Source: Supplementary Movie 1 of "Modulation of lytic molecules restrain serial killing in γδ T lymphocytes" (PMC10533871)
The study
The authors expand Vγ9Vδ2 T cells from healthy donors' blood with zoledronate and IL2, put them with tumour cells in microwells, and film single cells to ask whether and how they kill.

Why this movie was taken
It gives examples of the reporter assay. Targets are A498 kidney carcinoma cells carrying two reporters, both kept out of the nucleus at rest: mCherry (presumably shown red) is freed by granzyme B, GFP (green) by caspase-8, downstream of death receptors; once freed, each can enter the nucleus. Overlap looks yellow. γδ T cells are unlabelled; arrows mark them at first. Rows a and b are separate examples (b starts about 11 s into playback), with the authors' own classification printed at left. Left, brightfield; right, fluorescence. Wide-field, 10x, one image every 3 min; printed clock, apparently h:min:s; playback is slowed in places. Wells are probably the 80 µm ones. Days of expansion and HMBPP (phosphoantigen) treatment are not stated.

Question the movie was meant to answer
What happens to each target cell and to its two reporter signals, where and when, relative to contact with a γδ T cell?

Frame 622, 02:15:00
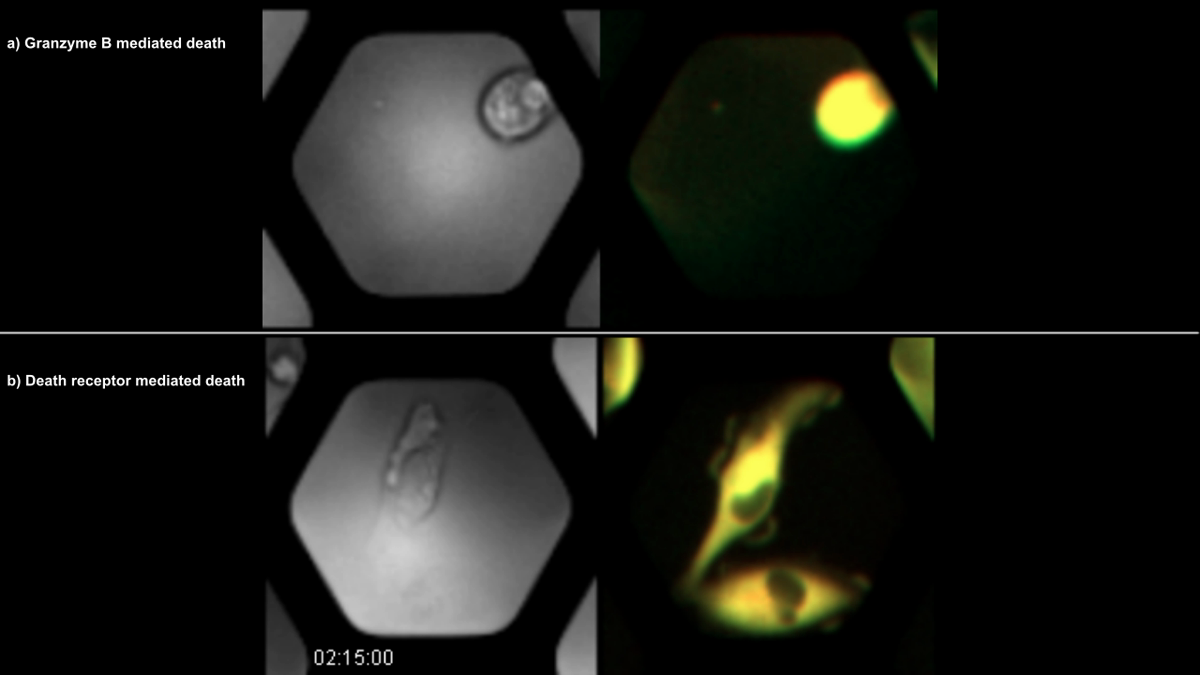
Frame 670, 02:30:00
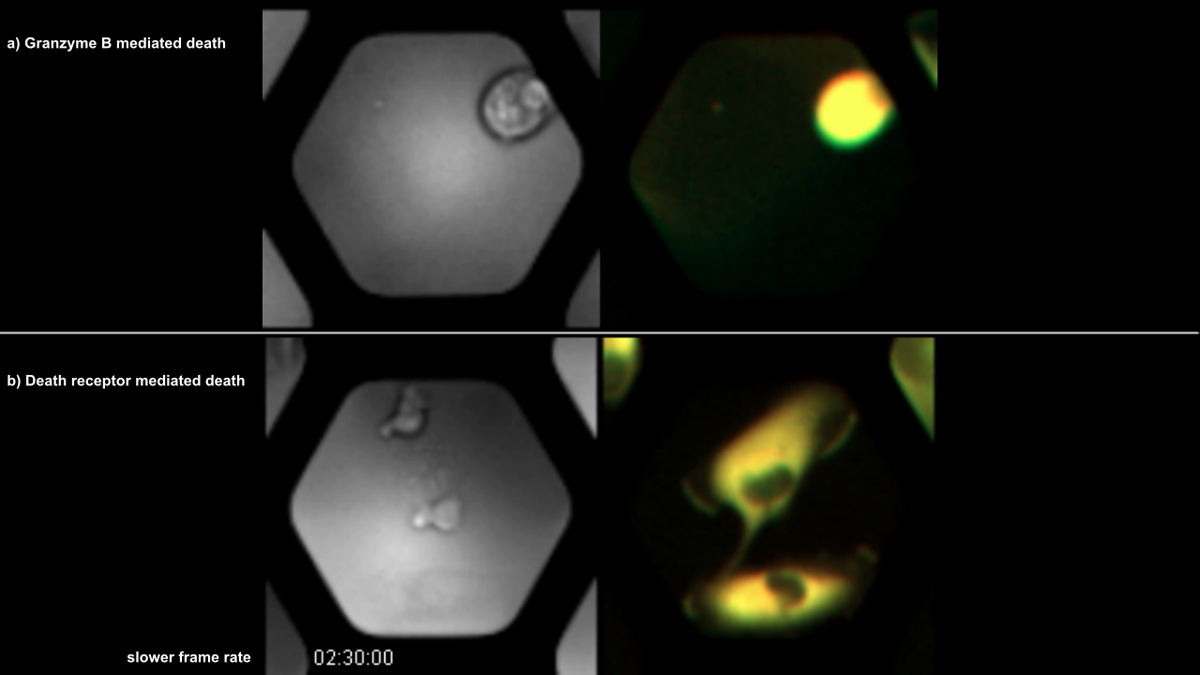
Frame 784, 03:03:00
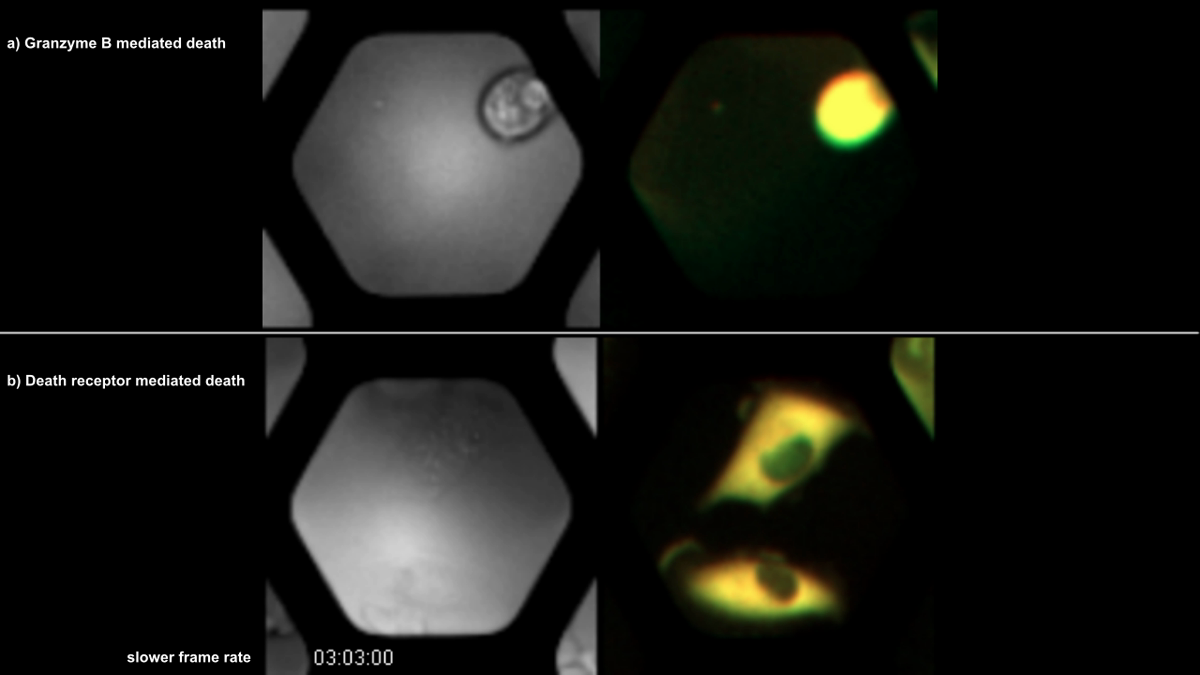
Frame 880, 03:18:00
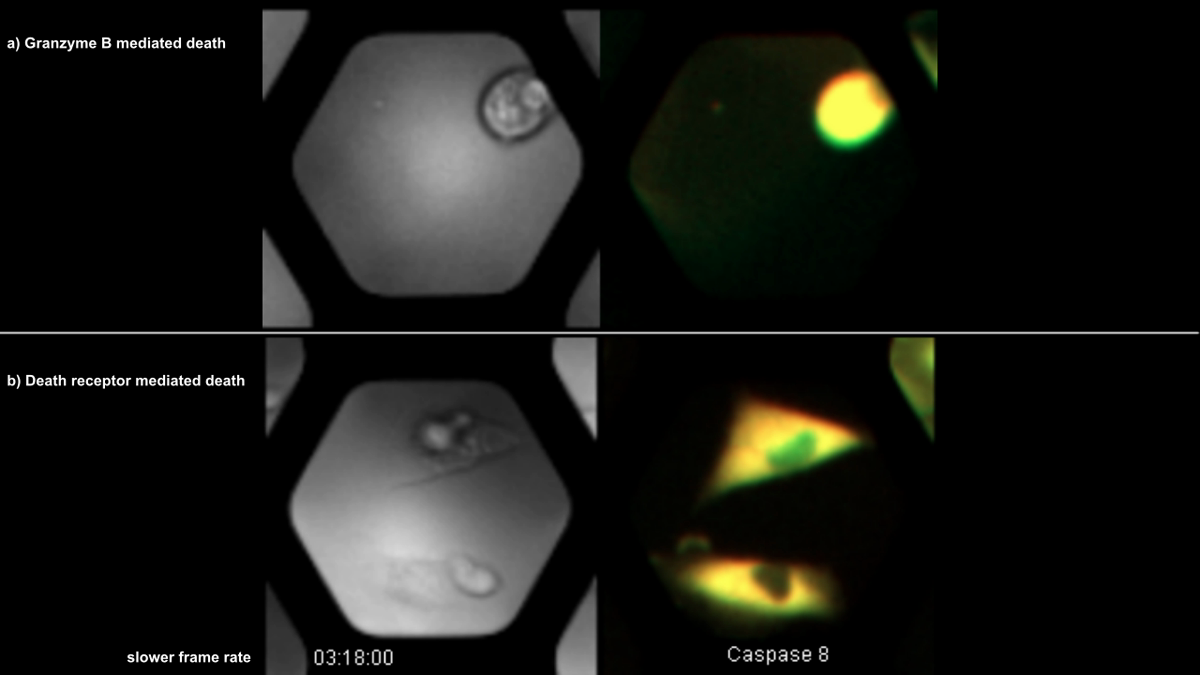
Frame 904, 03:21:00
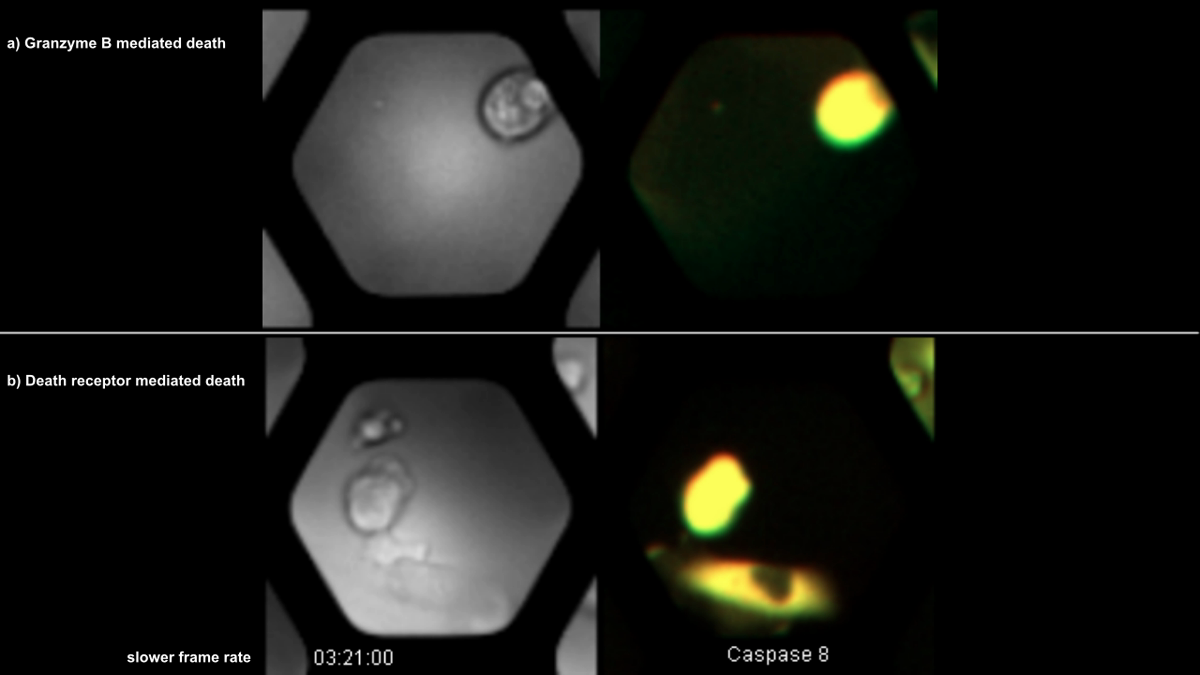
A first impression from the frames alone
Caspase-8 signal starts as a weak ramp and then accelerates, beginning before the authors' mark, while the target is still spread and remodelling. Seen in frames: nuclear GFP stays near 0.3 of the cytoplasmic level until 02:39, edges to 0.34-0.38 at 02:45-02:54, reaches about 0.4 at 03:00-03:09 and 0.6 at 03:15. mCherry stays near 0.25 and the neighbour's nucleus does not change. The printed caspase-8 label appears only from 03:06. Established knowledge: caspase-8 can act below a death threshold before executioner caspases are activated, and feedback can amplify it. Inference: the target may pass through a sublethal phase of 20 min or more, during which it still protrudes, before a switch-like rise. This differs from row a, where mCherry went from baseline to nearly 0.8 in 6 min, as expected from a bolus of protease. The two reporters may be cleaved or imported at different rates, so the comparison is only suggestive.

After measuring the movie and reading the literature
Death-receptor signal builds gradually before target collapses
In one filmed tumour cell killed by a gamma-delta T cell through death receptors, the caspase-8 signal enters the nucleus about 20 minutes before the authors mark it and then speeds up until collapse, a gradual build-up already described for NK-cell killing and for the death ligand TRAIL.

What cannot be tested comes first. The movie has no effector-caspase or mitochondrial marker, no inhibitor and no surviving hit cell, so 'sublethal phase' and 'feedback switch' remain untested.

When a lymphocyte kills through death receptors, caspase-8 has to be activated inside the target; granule killing injects ready-made granzyme B. The first reader saw the caspase-8 reporter enter the nucleus before the authors' mark, weakly and then faster.

In the one row-b target this is real. Using mCherry in the same nucleus to cancel thickness, the GFP-specific signal is more than 6 SD above baseline from 2:45, and its one neighbour stays flat. The label comes at 3:06 and collapse at 3:21, while the cell is still spread and changing shape. Earlier drift, before 2:45, is small and partly flattening, since mCherry rises too; the reader's quoted ratios were somewhat off.

The rise accelerates: a straight line is clearly worse. A smooth exponential does at least as well as two slopes, so no separate phase is shown. Against my reading, the slope increases about 2.7-fold near the label, and a constant cleavage rate with extremely slow import fits nearly as well as a quadratic.

Movie 7 event E, the only other caspase-8 death I could measure, also rises gradually and curves upward. Its lead before the label is weak: 0.143 just before the label, when five neighbours drift by up to 0.087. I withdraw my earlier 33-min figure. So the gradual course holds in 2 of 2 deaths, and the clear early lead in 1 of 2.

The source paper already shows the slow course: a nucleus greening over about half an hour (Suppl. Fig. 3b), and first signal to death taking roughly 50-200 min for caspase-8 against about 10 min for granzyme B (Suppl. Figs 4c and 5e). It gives no intensity curves.

Outside it, gradual caspase-8 against switch-like granzyme B is established for NK cells (PMC5216932). In TRAIL-treated cells, accumulating caspase-8 makes reporter product rise as the square of time (PMC4461398), which is enough for a weak start that speeds up.

Conclusion: a sound observation with an ordinary explanation, progressive caspase-8 activation read by a cumulative reporter. What is left is practical and rests on one cell: scoring onset by eye can be about 20 min late, so signal-to-death times may be somewhat underestimated. Limits: two cells, compressed 8-bit video, few controls.

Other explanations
1. Two phases with a feedback switch. For: slope 0.0042 to 0.0112 around 3:06; with the longer baseline two-slope (-390) beats quadratic (-379). Against: exponential is best in both windows (-272, -394) with fewer parameters; in the longer window the fitted first break is 1:18, not a death-linked event. About 0.15, not excluded.
2. Slow import of GFP cut at a constant rate. With lag up to 8 min it fits poorly, but with a free lag it reaches AICc -266 against quadratic -269, with the lag running to the 300-min bound, i.e. it just becomes a quadratic. Row a's mCherry fills the nucleus within minutes, which argues against so slow an import, but that is another protein and cell. About 0.1.
3. Thickness, respreading or chromatic artefact. For: both raw ratios rise at 2:30-2:42; neighbours in Movie 7 drift by up to 0.087 in E. Against: mCherry subtraction, registered channels, flat row-b neighbour, cytoplasm-ring saturation mostly low (0-0.13 from 2:30 to 3:15). About 0.05 for the rise after 2:45; likely for much of the change before it.
4. Stepwise delivery by repeated contacts: T cells touch or pass the target at 2:15, 2:30 and 2:42-2:57, too often to assign a step. Compatible with the main explanation.

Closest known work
PMC5216932 (opened), nearest: 'Gradual caspase-8 induction triggered by transient FasL binding versus switch-like granzyme-B activation'; primary NK cells on U-2 OS, FRET reporters; gradual, kinked caspase-8 rise before MOMP. Same contrast; differs in effector, target and reporter.
PMC4461398 (opened): initiator-caspase reporter in TRAIL-treated HeLa; product rises as the square of time, all cells show some activation, and a rate threshold separates survivors. Explains acceleration without a switch; soluble ligand.
PMC6092488 (opened): same ELQTD-GFP and VGPD-mCherry reporters with NK cells; specificity, and granzyme B signal about 20 min before death.
PMC3503975 (found, not opened): caspase-8/caspase-3 dual FRET.
Left as new: only that the curve can be seen with gamma-delta T cells (2 cells), and that one printed label is about 20 min late.

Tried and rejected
Threshold, hole-filling and star-convex segmentation failed or drifted on the upper cell; replaced by hole detection from hand seeds, overlays checked. Movie 7: first core sat on the nuclear edge; redone by hand, avoiding the tracking dot. My first Movie 7 claim of a 33-min lead (3 SD of the cell's own baseline, one neighbour) did not hold up against more neighbours and is withdrawn. Automatic Movie 7 tracking merged or lost cells, and 3 of 8 seeded neighbours (16, A, B) left their nuclei; of the 5 kept, 14 was off at the first image and 5 is off-centre in places. Movie 3b and 5b deaths viewed as candidates: no isolated green nucleus.

